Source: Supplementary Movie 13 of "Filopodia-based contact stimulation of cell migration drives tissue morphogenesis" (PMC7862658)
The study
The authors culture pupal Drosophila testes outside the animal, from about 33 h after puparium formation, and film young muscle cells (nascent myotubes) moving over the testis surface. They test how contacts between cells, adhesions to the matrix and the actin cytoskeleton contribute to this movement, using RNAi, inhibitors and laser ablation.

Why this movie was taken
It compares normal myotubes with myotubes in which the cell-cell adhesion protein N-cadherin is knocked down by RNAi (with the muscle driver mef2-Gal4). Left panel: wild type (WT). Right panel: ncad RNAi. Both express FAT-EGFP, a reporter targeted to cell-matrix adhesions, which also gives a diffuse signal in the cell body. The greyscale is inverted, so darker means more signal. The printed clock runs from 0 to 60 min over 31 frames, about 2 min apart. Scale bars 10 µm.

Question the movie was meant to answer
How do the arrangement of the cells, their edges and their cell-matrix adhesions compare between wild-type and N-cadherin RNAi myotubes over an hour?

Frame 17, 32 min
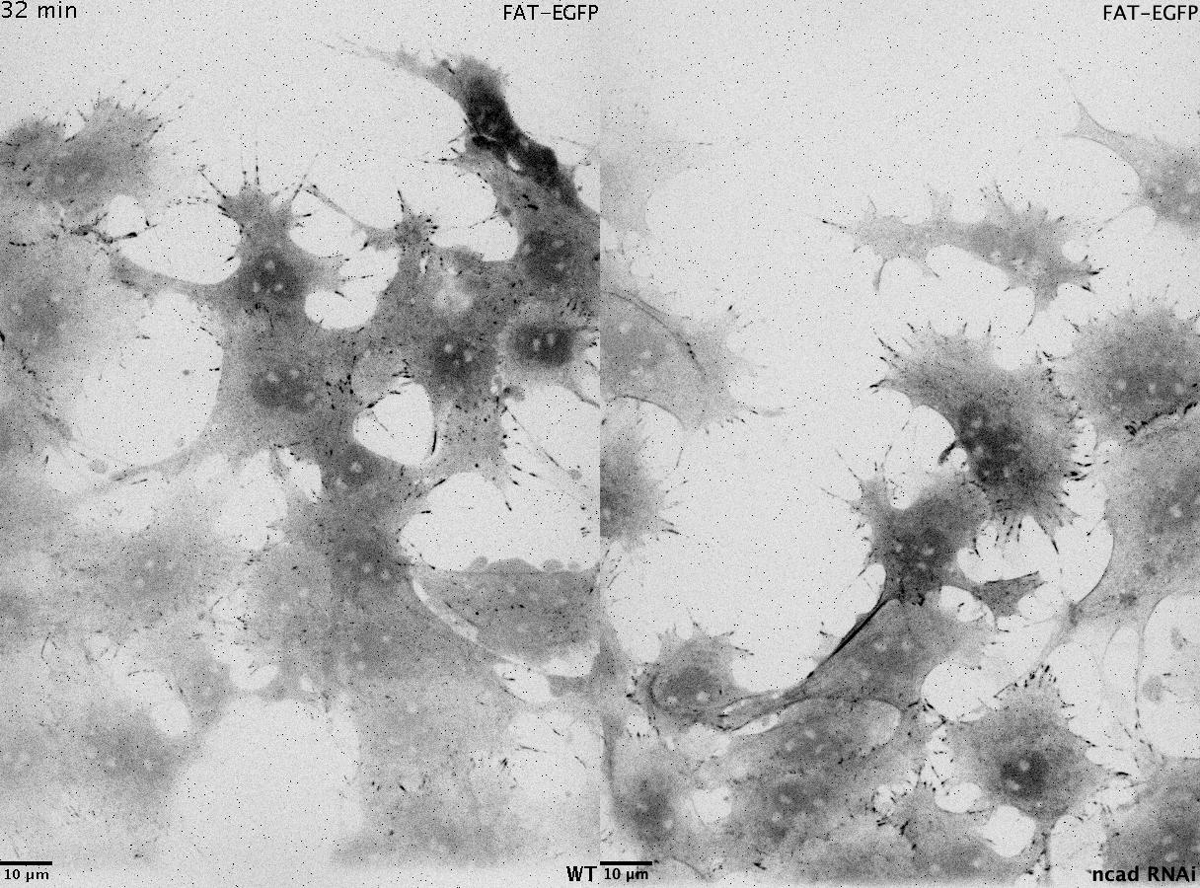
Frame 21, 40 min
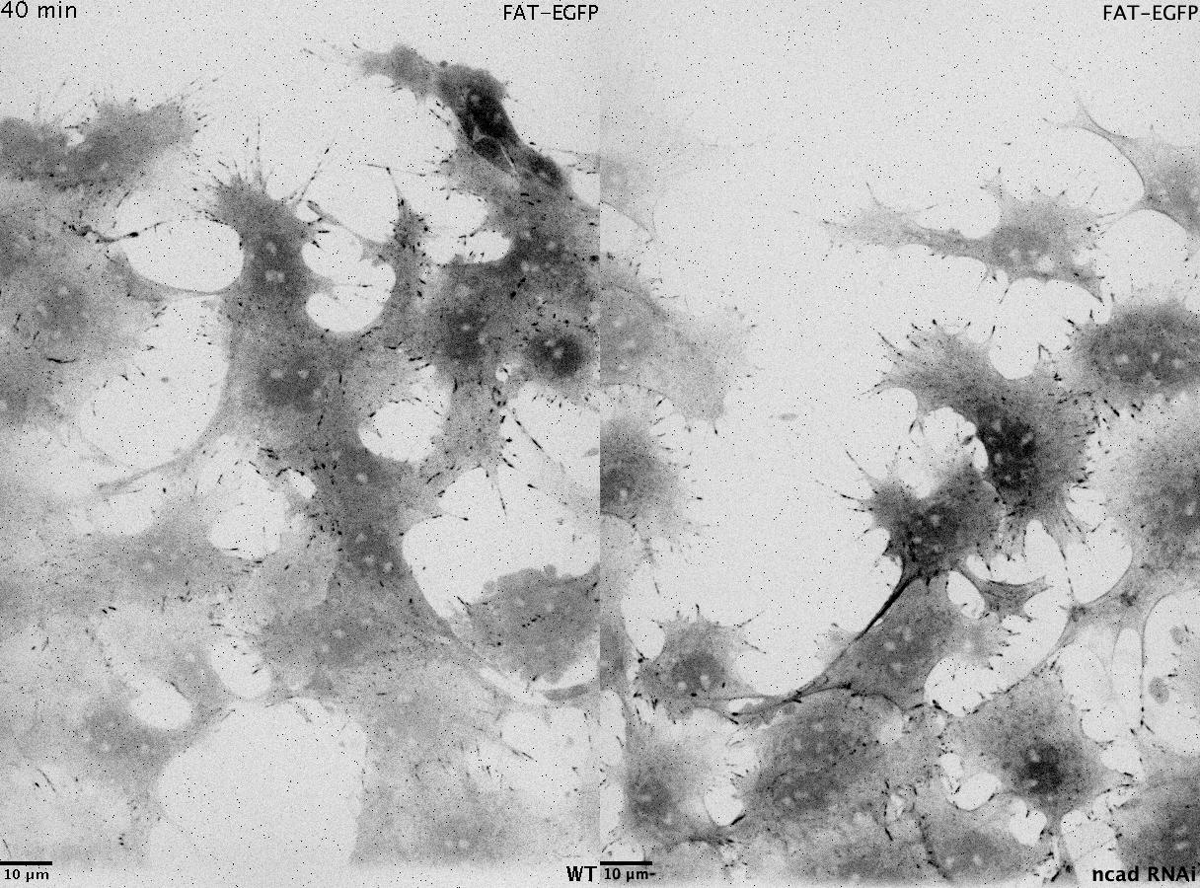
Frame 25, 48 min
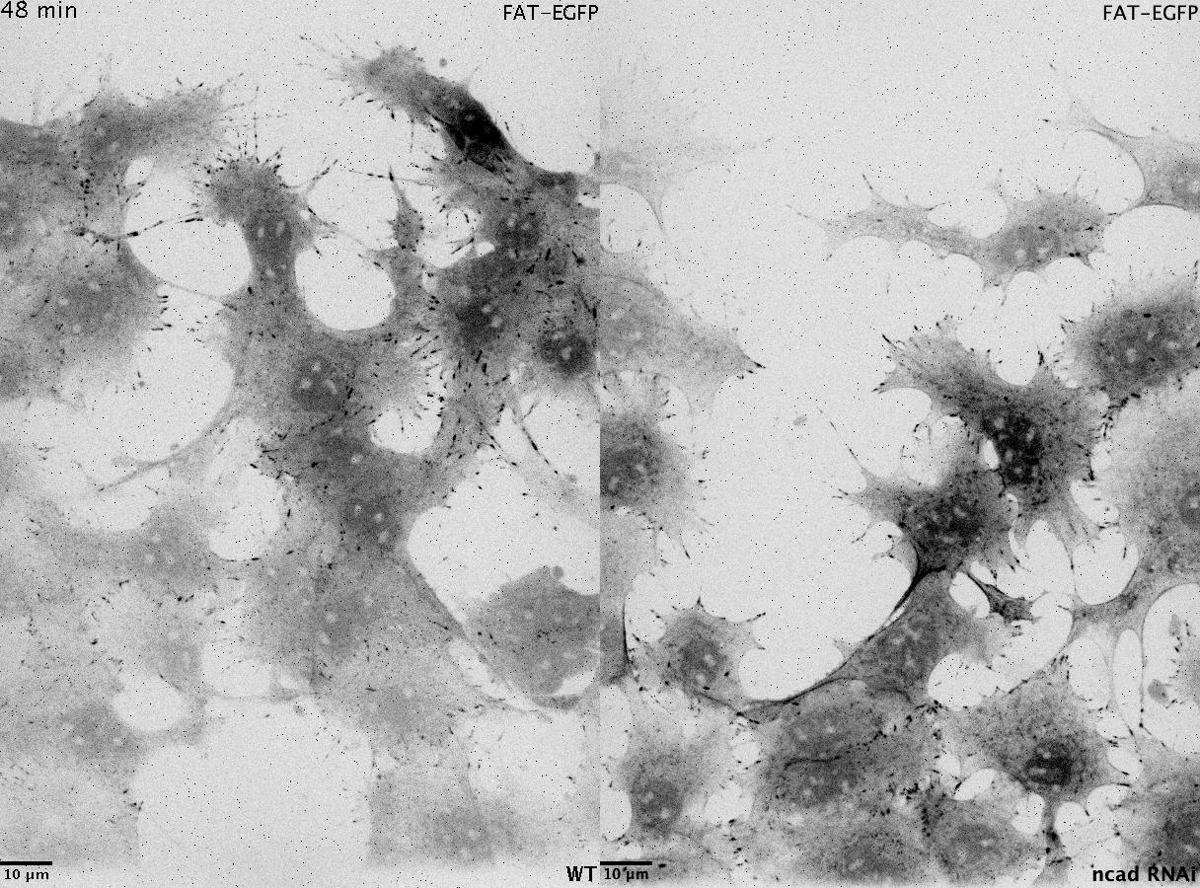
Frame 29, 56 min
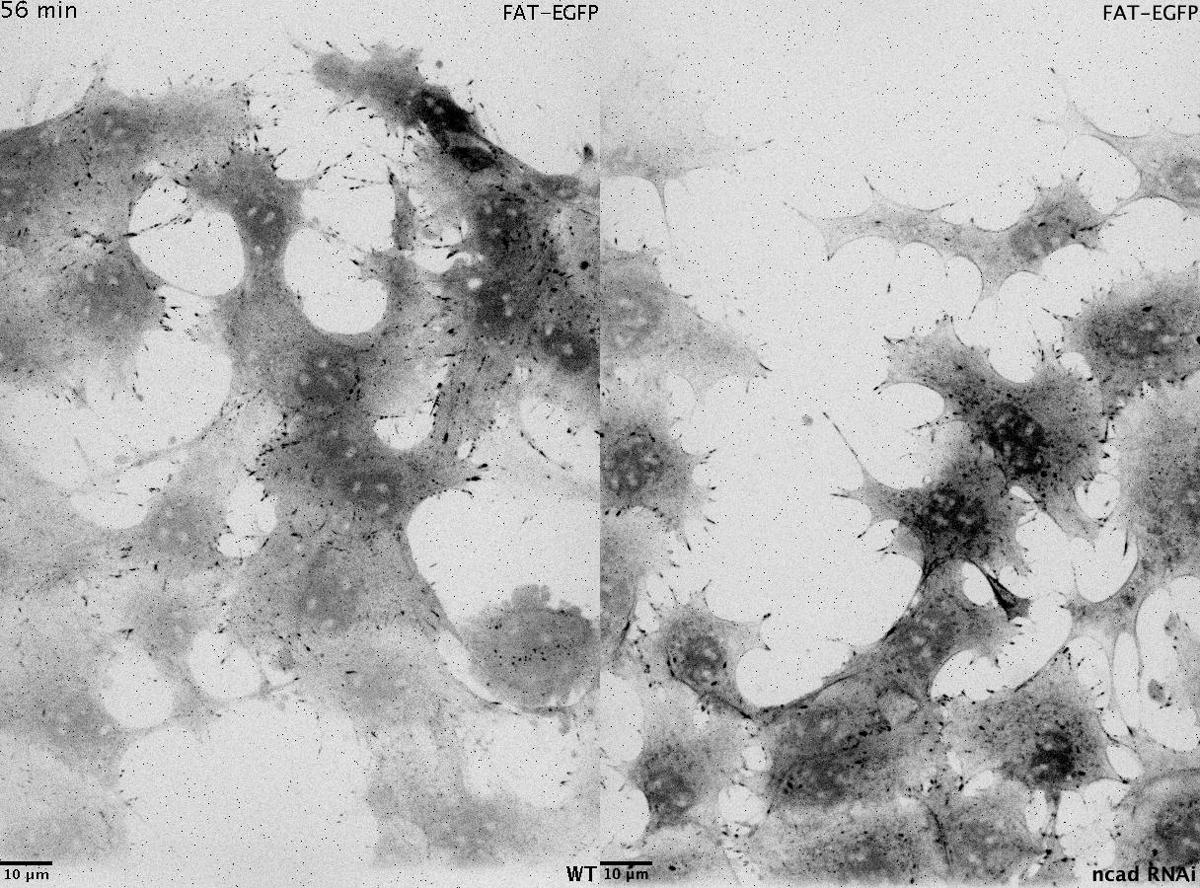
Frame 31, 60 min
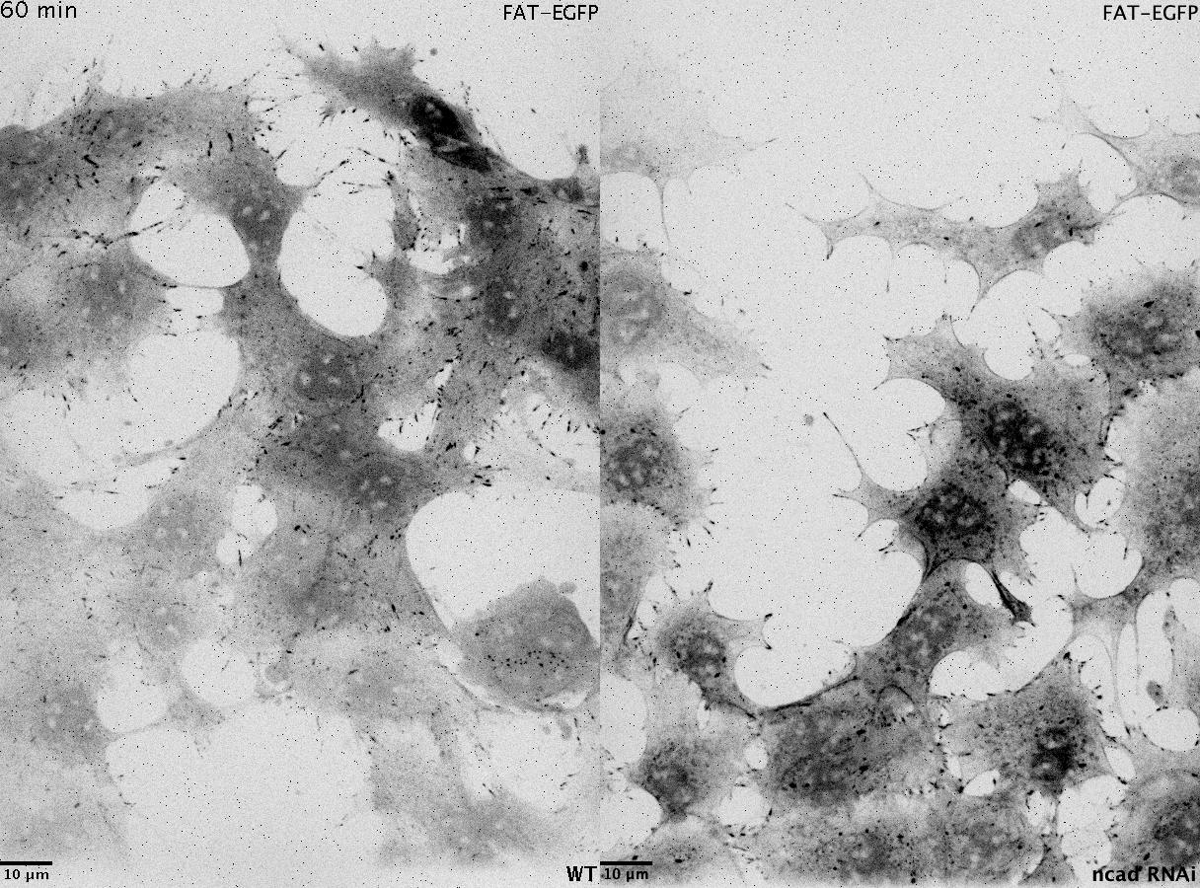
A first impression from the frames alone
Two adjacent wild-type gaps meet opposite fates at the same time across one cell bridge. Frames show the central gap being crossed by a thin lamella with a comb of short radial adhesions, while over the same minutes the front gap stays open, rounds up and merges with its neighbour. The bridge's rim on the front gap faces the direction of travel, yet it stays smooth and adhesion-poor. The bridge's other side, facing the central gap, is where spreading succeeds. Having a free edge, or facing outward, is therefore not enough to trigger adhesion and spreading. Inference: a local state such as edge tension, concave curvature or recent contact history selects a contractile or a protrusive rim, and one cell can hold both states a few micrometres apart.

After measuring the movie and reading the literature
Smooth and gripping cell rims around neighbouring gaps
In one pair of neighbouring gaps in a sheet of migrating fly muscle cells, the front gap keeps a smooth rim with few grip points while the gap just behind it is partly filled by a cell edge with more of them; the paper already describes both kinds of edge, and what makes an edge one kind or the other remains untested.

Young muscle cells crawl over the fly testis as a loose sheet with holes in it. The first reader saw two neighbouring holes in the wild-type panel behave oppositely. In this one pair the core is real. From frame 21 to 31 the central gap shrinks from 154 to 46 um2 as a thin fan of cell edge spreads into it, while the front gap grows (boxed area 256 to 375 um2) and opens into its neighbour. The bridge's rim on the front gap hardly moves. On straightened rims it carries 0.06 adhesion spots per um against 0.22 on the fan; the fan is higher in 7 of 7 frames, barely so in 2. The fan was traced by hand, and two cruder detectors saw no difference.

Several details need changing. The central gap is not closed by the end. The front gap held filopodia and a tongue that withdrew by about frame 24. A row of spots runs 2-3 um behind the front rim. A border-like line crosses the bridge in frames 18-20, so 'one cell holding both states' is unproven.

The ordinary explanation is in the source paper. It divides edges into adhesive free edges, cell-cell edges and stretched edges with actin cables, and plots almost no adhesions on the last (Fig. 3k). It describes cables around larger gaps. I infer, at about 80 %, that the front rim is such an edge; no actin channel here can show it. By eye, Movies 9 and 10 also have smooth and comb rims side by side (2 of 2). That a free edge alone does not ensure adhesions is correct, and already plotted.

What selects the state is untested, except curvature. Concave curvature is the known candidate in epithelia, but adhesion did not follow measured curvature in this movie or Movie 10; that null is provisional because the code was not checked on the visible pair. Another pattern appeared: rims facing travel had fewer adhesions than rear-facing rims in wild-type Movie 13 (27 of 31 frames) and Movie 10 (10 of 13 frames before ablation, 48 of 50 after), but not in the N-cadherin RNAi panel (8 of 28 frames). I did not find this in the text and figures opened; the supplementary figures were not viewed. Adhesions left by the cell ahead could produce it. With two wild-type movies, one knock-down panel and repeated frames, it is a lead only. The test is to score rim direction, actin cable and adhesions per gap across many testes.

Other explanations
1. Local concave curvature selects the smooth state. FOR: reported for epithelial colonies; the front rim is concave. AGAINST: adhesion density does not follow curvature in WT (rho -0.005, 1862 sections from 159 gap-frames), RNAi (rho -0.01, 947 sections), or Movie 10 (rho -0.07 before, the expected direction but tiny, and +0.03 after ablation). The unvalidated first test gave -0.02 in WT and +0.10 in RNAi. The curvature is coarse and sections repeat across frames. About 25 % as main selector.
2. Rim direction / trailing edge: adhesions on the rear-facing side of a gap are left by the cell ahead. FOR: in WT, travel-facing rims have fewer adhesions. AGAINST here: the fan advances into the gap. About 40 % as contributor.
3. Recent history: filopodia withdrew from the front gap just before rounding, and the paper ties Rho pulses to retraction (Fig. 7). AGAINST: one event. About 35 % as contributor.
4. Two cells rather than one cell with two states. FOR: border-like line. AGAINST: diffuse signal looks continuous later. About 50 %.
5. Focus or segmentation artefact. Under 10 %: nuclei and adhesions are sharp on both sides of the bridge.
Contributions are not exclusive.

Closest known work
Nearest: PMC7862658 (source, opened): same tissue and reporter; reports adhesion-poor actin-cable edges and adhesive free edges. Left as new: only the paired example, and an unconfirmed lead that rim type goes with rim direction within gaps.
PMC10482382 (opened): focal adhesions at convex and actin cables at concave edges of epithelial colonies, with a tension model; different cells, and my curvature test did not reproduce it here.
PMC5769643 (passages read): earlier testis myotube paper; holes after cad-N or sqh knock-down; the passages read say nothing on rim types.
PMC12527913 (abstract only): crawling at convex, purse-string at concave edges of epithelial gaps.
PMC4510701 (abstract only): gap geometry regulates crawling and cable closure, which coexist.
PMC4309897 (abstract only): cables or protrusions depending on matrix.

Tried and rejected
First blob detectors marked cell-body texture and gap-edge shading and did not separate the visible comb from the smooth rim; their nulls were discarded, and this is a choice made after seeing the result. The first whole-panel curvature test used such a detector and is not relied on. A check returned no output and a check crashed. The a check straightened-rim count separates the visible case, weakly in 2 of 7 frames. The gap-rim code of checks uses similar along-rim contrast but was not run on that pair as a positive control, so its curvature null is provisional. Movie 9 was inspected by eye only because tracking markers cover adhesions. Spearman p values are ignored because sections repeat across frames.

